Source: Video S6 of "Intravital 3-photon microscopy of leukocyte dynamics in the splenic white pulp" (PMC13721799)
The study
The authors surgically expose and stabilise the spleen of living, anaesthetised mice on a custom platform, and use 3-photon microscopy to film leukocytes deep in the organ.

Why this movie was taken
It belongs to the discussion of the method's technical limits, and shows two example recordings side by side, after a title card. Both are spleens of XCR1-Venus mice. Green: XCR1-Venus, marking conventional type 1 dendritic cells. White: transferred lymphocytes from ubiquitous tdTomato (ubiTomato) mice. Magenta: second harmonic generation (SHG), label-free signal from collagen. Blue/cyan: third harmonic generation (THG), label-free signal used in the paper to show structures such as blood vessels. The general protocol is 1,300 nm excitation, 13 planes 3 µm apart, one stack every 30 s; settings for these two recordings are not given separately. The printed clock ends at 0:45:00 in both panels. The scale bar appears to read 25 µm. The exact spleen region in each panel is not labelled.

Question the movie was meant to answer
Over the recording, how do the lymphocytes and the surrounding tissue behave in each panel, and do the two panels differ?

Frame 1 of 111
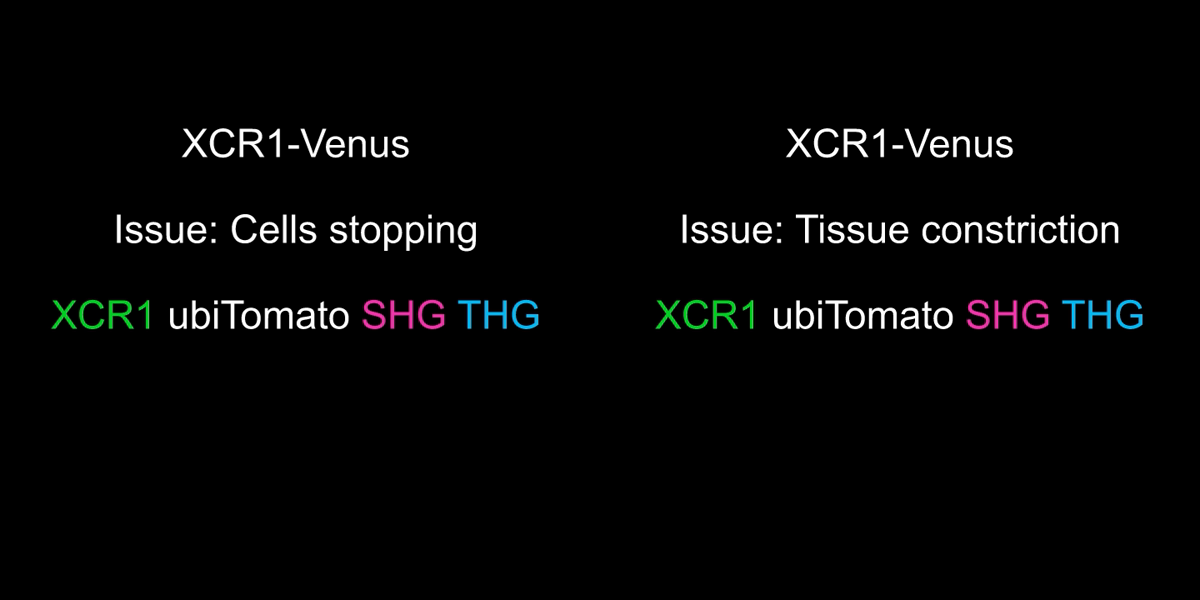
The spleen filters blood and hosts immune responses in its white pulp, where lymphocytes leave the circulation and crawl through a stromal network guided by chemokines. In other intravital work, T cells there move at roughly several micrometres per minute, scanning dendritic cells for antigen. XCR1-Venus marks conventional type 1 dendritic cells, which specialise in cross-presenting antigen to CD8 T cells; the transferred tdTomato lymphocytes are the moving partners. SHG from collagen outlines the capsule, trabeculae and the sheaths of larger vessels, and THG helps show vessels, so together they give fixed landmarks against which cell crawling can be separated from whole-tissue movement.

That crawling needs oxygen, warmth and blood flow, all of which surgical exposure can disturb. The spleen can also change volume, through vascular tone, blood filling and, to a modest extent in mice, contractile cells in its capsule and trabeculae.

No tissue is visible yet: this title card names only the authors' verdicts, "cells stopping" for one spleen and "tissue constriction" for the other. The coming frames should test whether lymphocytes lose motility while the tissue holds still in the first, and whether cells and collagen shift together in the second.

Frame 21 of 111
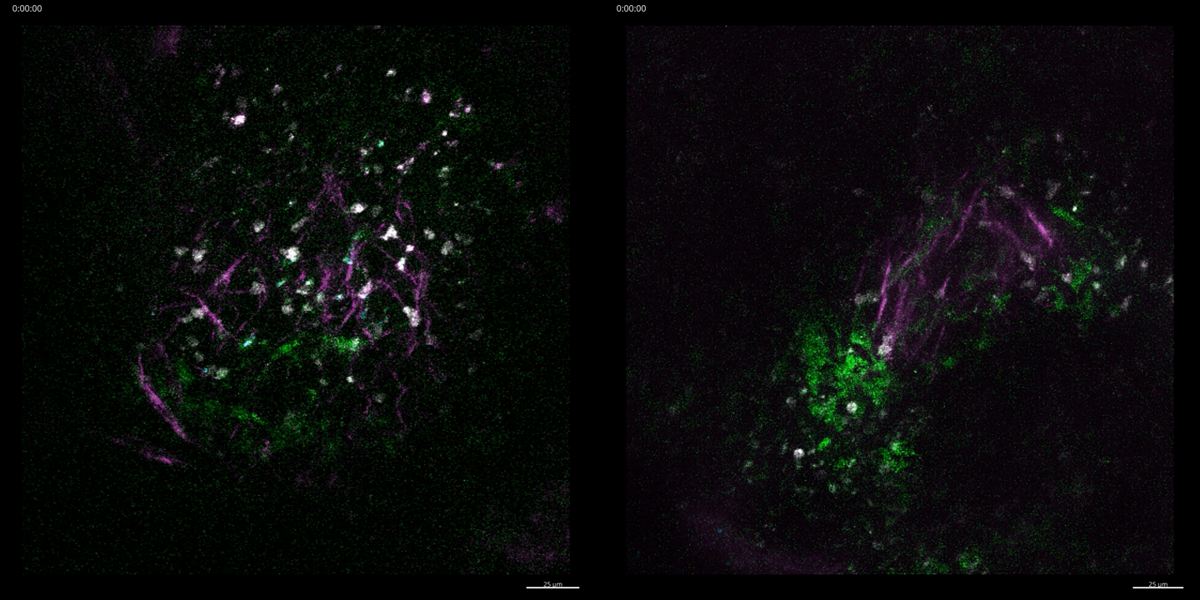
Both spleens start (clock 0:00:00) with transferred lymphocytes settled among cDC1s and collagen, the arrangement needed for antigen scanning. In the "cells stopping" spleen, many lymphocytes lie among and beyond a loose mesh of collagen fibres, with a diffuse cDC1 patch along one side. In the "tissue constriction" spleen, lymphocytes are sparser. A dense cDC1 cluster, its bodies and processes too interwoven to separate, sits at one end of a bundle of roughly parallel fibres, with a few rounded lymphocytes in and beside it; smaller cDC1 patches and lymphocytes sit at the other end.

The parallel fibres probably belong to a vessel sheath or trabecula; in other intravital spleen work, T cells enter the T zone along collagen-rich vessel walls (PMC7237890). The near-end cluster may be part of a T-cell zone or its marginal border, since mouse cDC1s are found in both, whereas bridging channels mainly hold cDC2s (PMC6474365). Neither region is labelled. THG shows scattered specks in the first spleen and nothing clear in the second, so collagen is the better landmark here.

This single time point shows neither motility nor constriction: rounded lymphocytes could be pausing, seen end-on or already impaired.

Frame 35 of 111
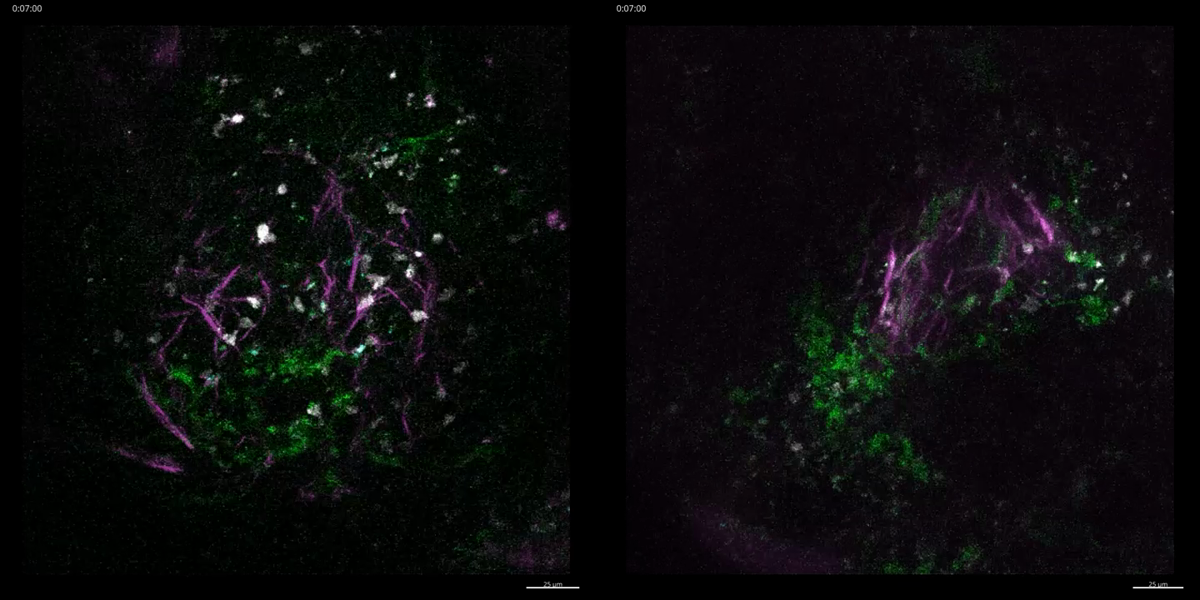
In the "cells stopping" spleen, lymphocytes are crawling but already slowing. At first nearly half of the tracked cells shift more than 5 µm in 2.5 minutes; from about 2:30 only a quarter do. Many are irregular or elongated, as expected of actin-driven migration, and the collagen slides only about 2-3 µm over these seven minutes, so they are moving through the tissue rather than with it. Motility is uneven: one bright cell or small clump, just beyond the denser collagen, barely shifts after about 2:30, and another farther out hardly moves from the start, so that second cell cannot be used to date a later arrest. The cDC1s resolve into a reticular network; new fibres also come into view, so a small depth shift is more likely than cDC1 movement or rising Venus.

In the "constriction" spleen, the collagen bundle keeps its overall outline, but its inner fibres change and the cDC1 cluster fades and looks looser. The rounded lymphocyte beside the cluster dims yet keeps its place throughout, so it is a stationary cell passing partly out of focus rather than one that crawled away; the one within the cluster is still faintly visible at 2:30. Tissue sliding through focus probably contributes; net shortening is not evident.

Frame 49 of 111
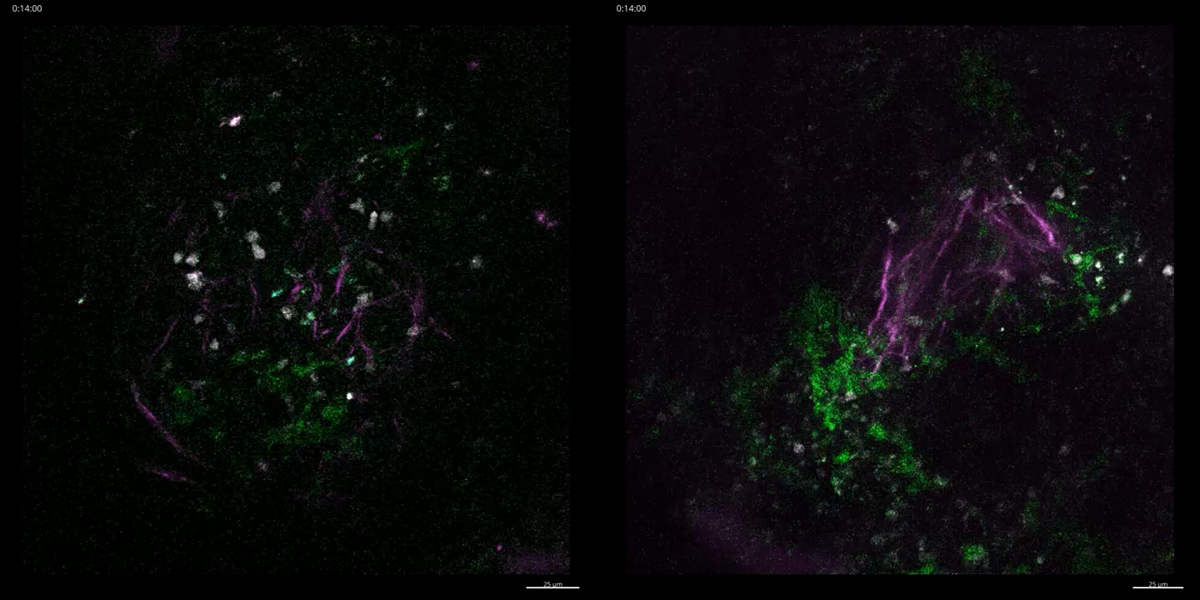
The first spleen reaches widespread arrest, though unevenly. From 7:30 only about one tracked lymphocyte in eight shifts more than 5 µm in 2.5 minutes, and fewer do by the end. By 14:00, several hold their ground: the bright cell or clump noted earlier, now a pair, a cell beside the outer collagen fibres, and a small round cell near the cDC1 network from about 9:30. A small group also gathers beyond the mesh. Holding still for minutes fits reduced actin-driven migration, possibly from local hypoxia, cooling or poor perfusion, but stable contacts could look similar. Mesh collagen weakens from about 10:00, and all signals are low at 14:00, so focus or signal loss probably explains the fewer visible cells better than departure.

In the "constriction" spleen, lymphocytes within the cDC1 cluster sharpen again and stay numerous at the bundle's other end. The rounded lymphocyte beside the cluster has not moved, so slow cells are present here too. The cluster brightens and dims several times while the bundle keeps its length and orientation, which fits tissue shifting through focus. Sustained constriction is still not evident.

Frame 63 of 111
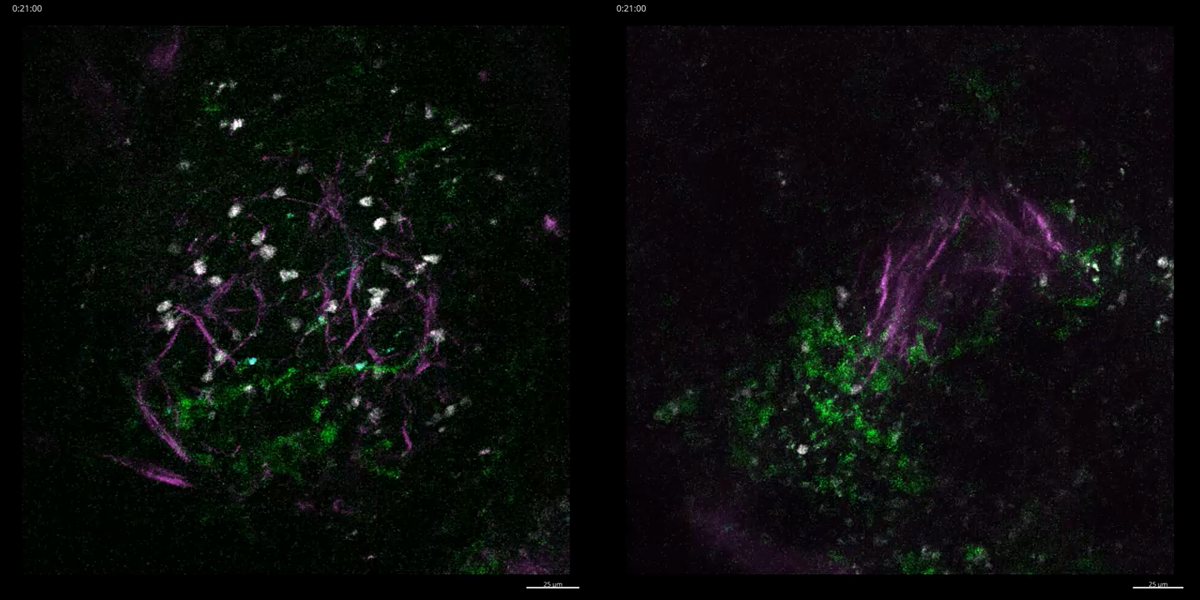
Arrest in the first spleen now persists rather than deepening: fewer than one tracked lymphocyte in ten shifts more than 5 µm in 2.5 minutes. From about 15:00 to 21:00, several lymphocytes hold their places against the collagen: the pair near the mesh, a cell in its interior and those beside the inner and outer fibres. Others, mostly toward the edge of the mesh next to the cDC1 network, keep reshaping and shifting until about 18:30, and fewer do so afterward. By 21:00 most look compact, as lymphocytes do when they lose the front-to-rear polarity needed for crawling. Most of the stopped cells lie away from obvious cDC1 signal, which favours a shared physiological cause, perhaps poor oxygen or perfusion, over stable cDC1 contacts. Lymphocytes, fibres and cDC1 signal recover together, supporting focus recovery rather than new arrivals.

In the "constriction" spleen, lymphocytes at the bundle's far end are abundant at 17:30 but sparse by 21:00, as nearby cDC1 signal also thins. That joint loss suggests tissue sliding out of depth more than migration. The rounded lymphocyte beside the near cDC1 cluster still holds its place. The bundle flexes slightly and inconsistently, without sustained shortening.

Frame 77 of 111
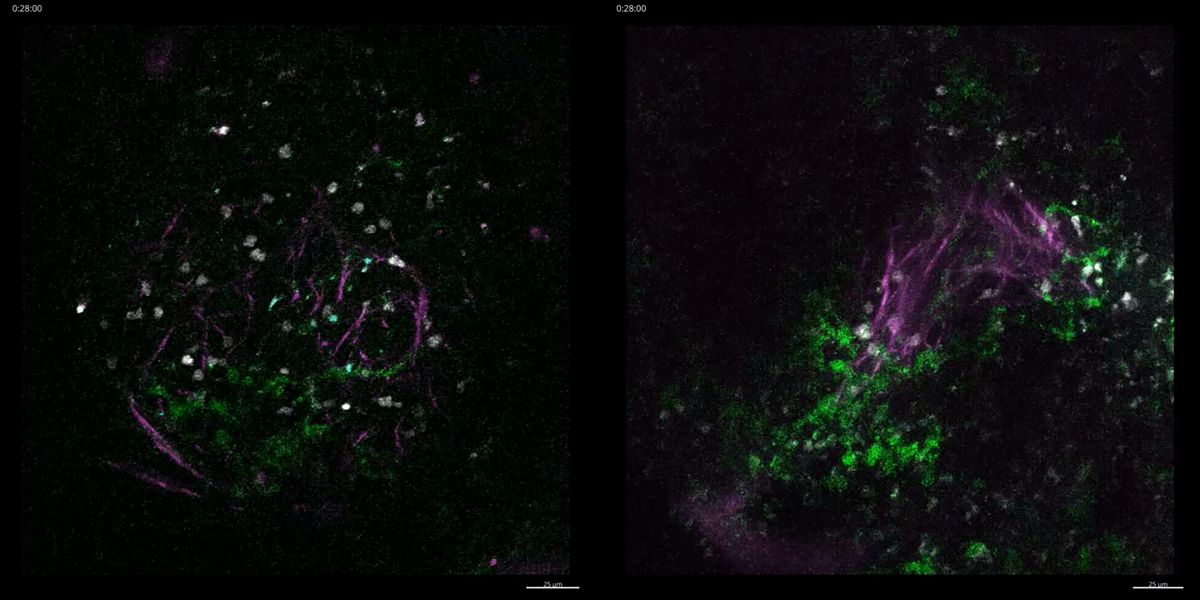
In the first spleen, arrest persists while the imaged depth shifts. The pair inside the mesh edge holds nearly the same place from 21:00 to 28:00, and most visible cells are compact; a minority, about one tracked cell in seven, still shift more than 5 µm in 2.5 minutes. The bright cells beyond the mesh also stay put, but one has done so since 0:00, so it says little about loss of motility. Lymphocytes, cDC1s and collagen all dim from 26:00 and are faintest near 27:30. They return with mesh fibres missing and the curved fibres on the far side clearer, so a depth change better explains the apparent rearrangement than resumed crawling or cell death. Loss of polarised, actin-driven migration could reflect poor oxygen or perfusion, though neither is measured.

In the "constriction" spleen, lymphocytes gather where the bundle meets the cDC1 cluster. One is bright and stretched along a fibre at 24:30 but gone from there soon after, suggesting crawling or passage through depth. The rounded lymphocyte beside the cluster stays in place until it dims after 25:00, having held for 25 minutes. Lymphocytes and cDC1s fade across the field at 26:00, then return together at both ends. Landmark fibres along the bundle keep their spacing, so this favours tissue moving in depth over shortening in this plane; constriction outside the plane could drive it.

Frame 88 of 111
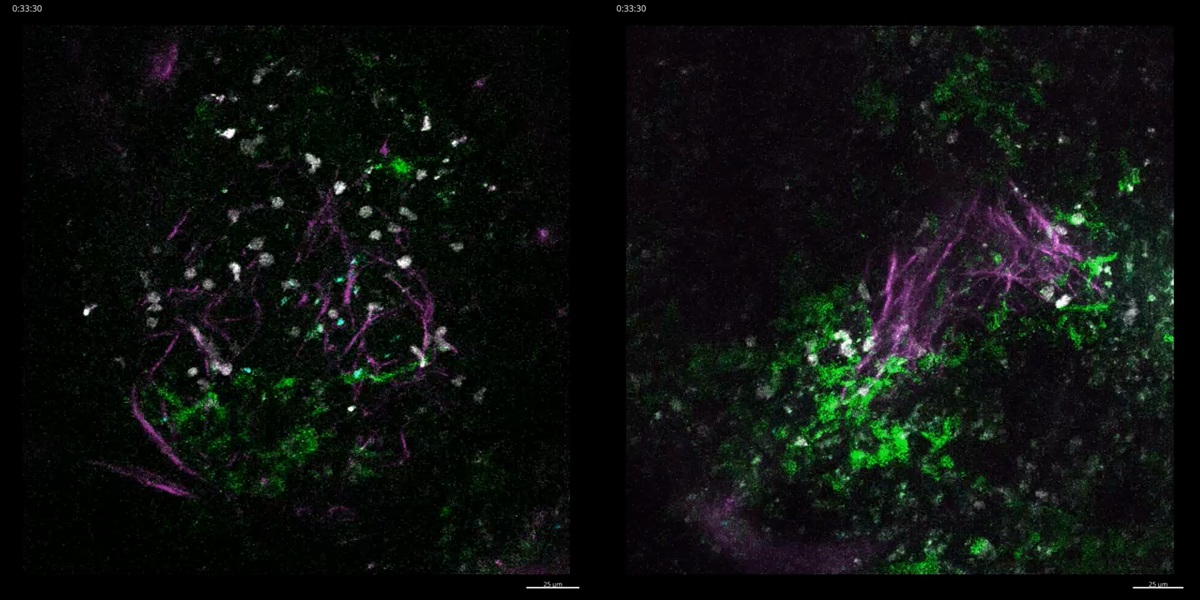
Arrest in the first spleen is patchy. The bright cell beyond the mesh still holds its place, and many lymphocytes remain compact. However, a group inside the mesh edge nearest the cDC1 network regroups between 29:00 and 33:30, and one cell is elongated at the end. The group on the outer curved fibre also reshapes, so some cells probably retain actin-driven motility, as uneven oxygen or perfusion would allow. Mesh fibres, cDC1s and lymphocytes strengthen together, which fits a return through depth better than new arrivals.

In the "constriction" spleen, new tissue comes into the imaged depth. Between 28:00 and about 31:00, cDC1 signal roughly doubles at both ends of the bundle, lymphocytes brighten, and granular THG appears past the far end for the first time before levelling off. Collagen landmarks keep their spacing, so the change is a shift through depth, not shortening in this plane. Lymphocytes accumulate where the near end meets the cDC1 cluster, and one lies stretched along a fibre, consistent with local crawling. At the far end, two lymphocytes stay beside the fibres and cDC1 processes from 31:00 to 33:30. This could be a contact or a pause; antigen recognition cannot be inferred.

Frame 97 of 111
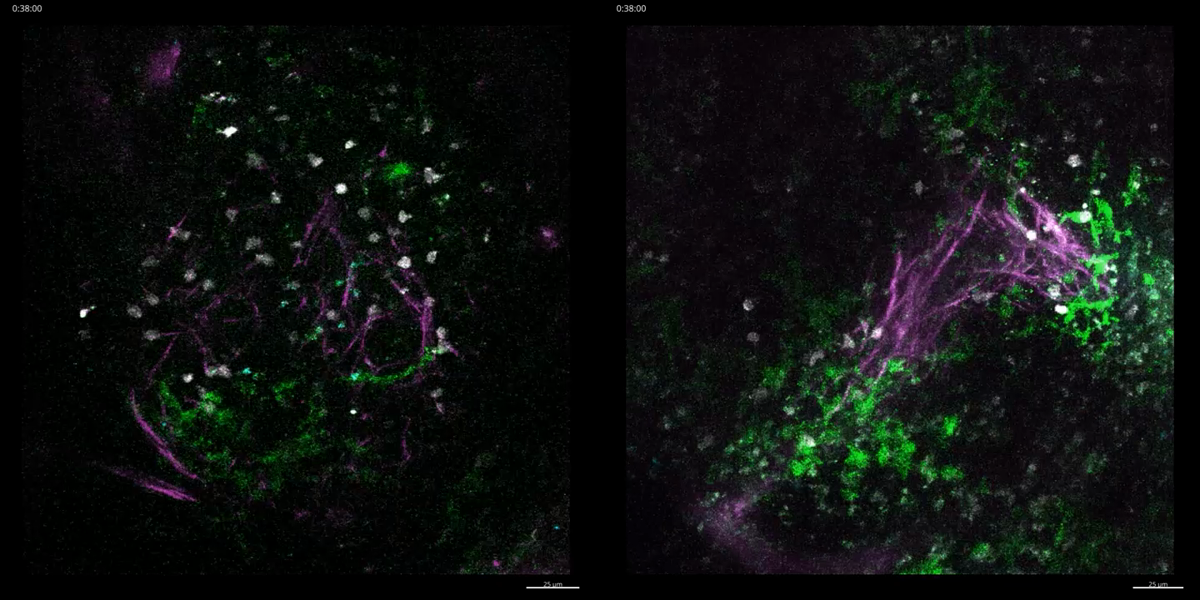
Tissue in the "constriction" spleen is probably tilting or sliding in depth, because its two ends change in opposite ways. The near-end cDC1 cluster thins and its lymphocytes spread along the bundle, then become few and dim. By 38:00, far-end cDC1s are brighter, with clear branching processes, and the curved collagen beyond the near cluster also sharpens. The bundle keeps its length, so uneven contraction outside this plane is possible but unproven.

Lymphocyte motility survives there: what looks like one cell stretches along a far-end fibre at 34:00, shifts roughly a cell length or more against steady collagen by about 36:00, then rounds up. Below it, another stays beside a cDC1 process throughout, making a lasting contact or arrest more likely than a brief pause.

In the first spleen, arrest remains widespread but incomplete. Many compact lymphocytes, including the bright cell beyond the mesh, hold their places, while cells inside the mesh and on the outer curved fibre still reshape and regroup. The main collagen fibres barely shift, so the lost displacement reflects the cells themselves.

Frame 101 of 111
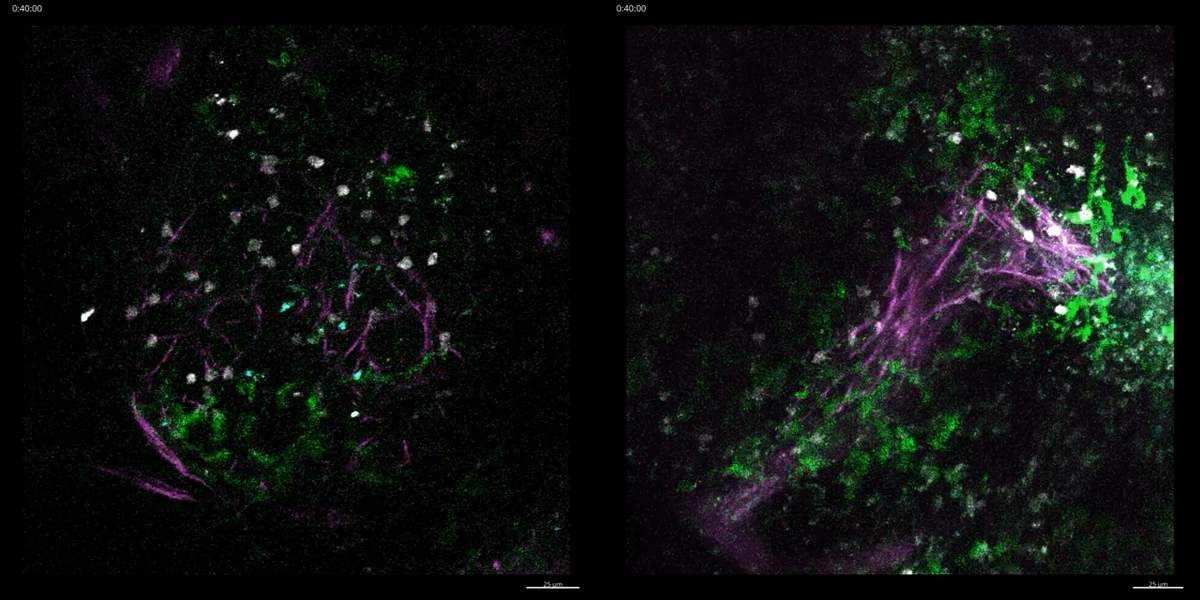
The "constriction" spleen keeps shifting in depth, and its far-end lymphocytes mostly stay put. Near-end cDC1 signal halves until the collagen trailing toward the curved structure shows more clearly, while far-end cDC1s brighten further and more of their processes appear beyond the bundle. Granular THG past the far end now climbs again, from 38:00 on, as more of that neighbouring tissue enters the plane. The bundle again holds its length, so tilt or sliding explains this better than in-plane shortening.

One lymphocyte still sits beside the lower cDC1 process and another on the upper one throughout, fitting lasting contacts or arrest. A third, along a fibre, fills out and then becomes compact with almost no net movement. At the bundle's apex, one cell brightens and then shrinks away as a neighbour brightens; both could be crossing the imaged depth. Slowed lymphocytes are therefore not unique to the first spleen.

In the first spleen, the bright cell beyond the mesh elongates without travelling, so changing shape alone does not show migration. A few cells inside the mesh still regroup beside steady collagen.

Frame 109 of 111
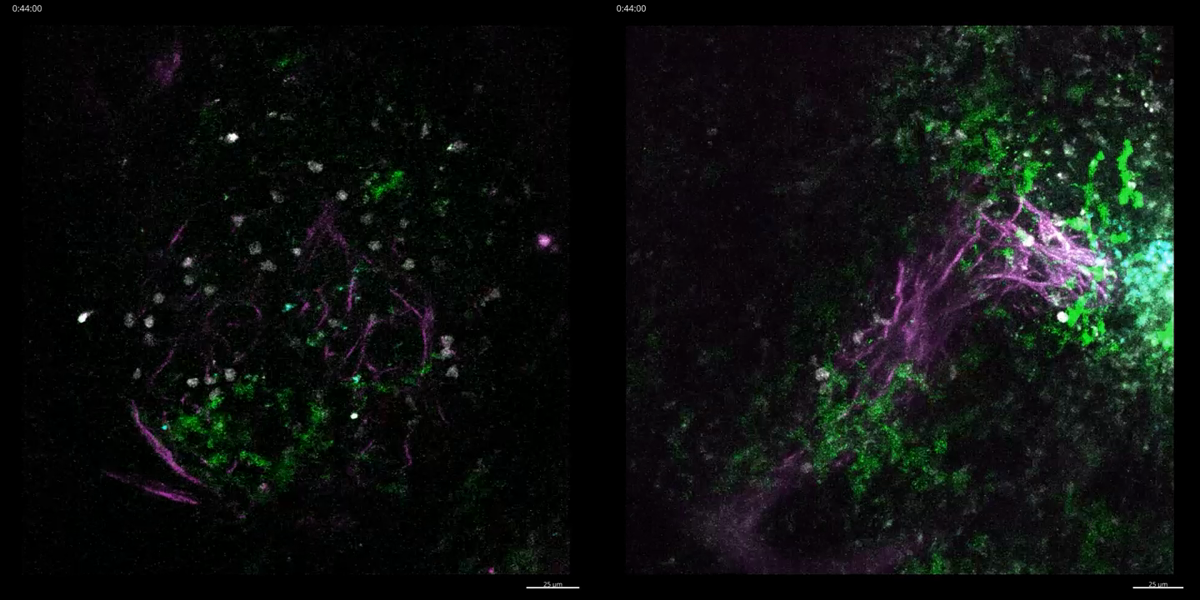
The "constriction" spleen keeps moving through depth without shortening. Far-end cDC1s and collagen stay bright while the fibres trailing toward the near end and the curved collagen beyond it fade by 44:00. The granular THG signal past the far end rises steadily through the whole interval. It may come from blood-filled tissue, such as red pulp, entering the plane: haemoglobin strongly enhances red-cell THG at excitation near 1,230-1,300 nm (PMC9879988). Increased local blood filling is possible but less supported.

The bright lymphocyte at the apex and another just beyond it hold place until about 43:00, then fade by 44:00. The lymphocyte on the upper cDC1 process also fades, so how long its contact lasts is uncertain. The one beside the lower process remains, now about thirteen minutes after 31:00, though whether this is contact or arrest is still open.

In the first spleen, arrest stays incomplete. The bright cell beyond the mesh and several compact ones keep their places relative to collagen, while small groups inside the mesh and on the outer curved fibre rearrange. Mesh fibres and lymphocytes dim together near the end, which suggests a depth shift rather than cell death.

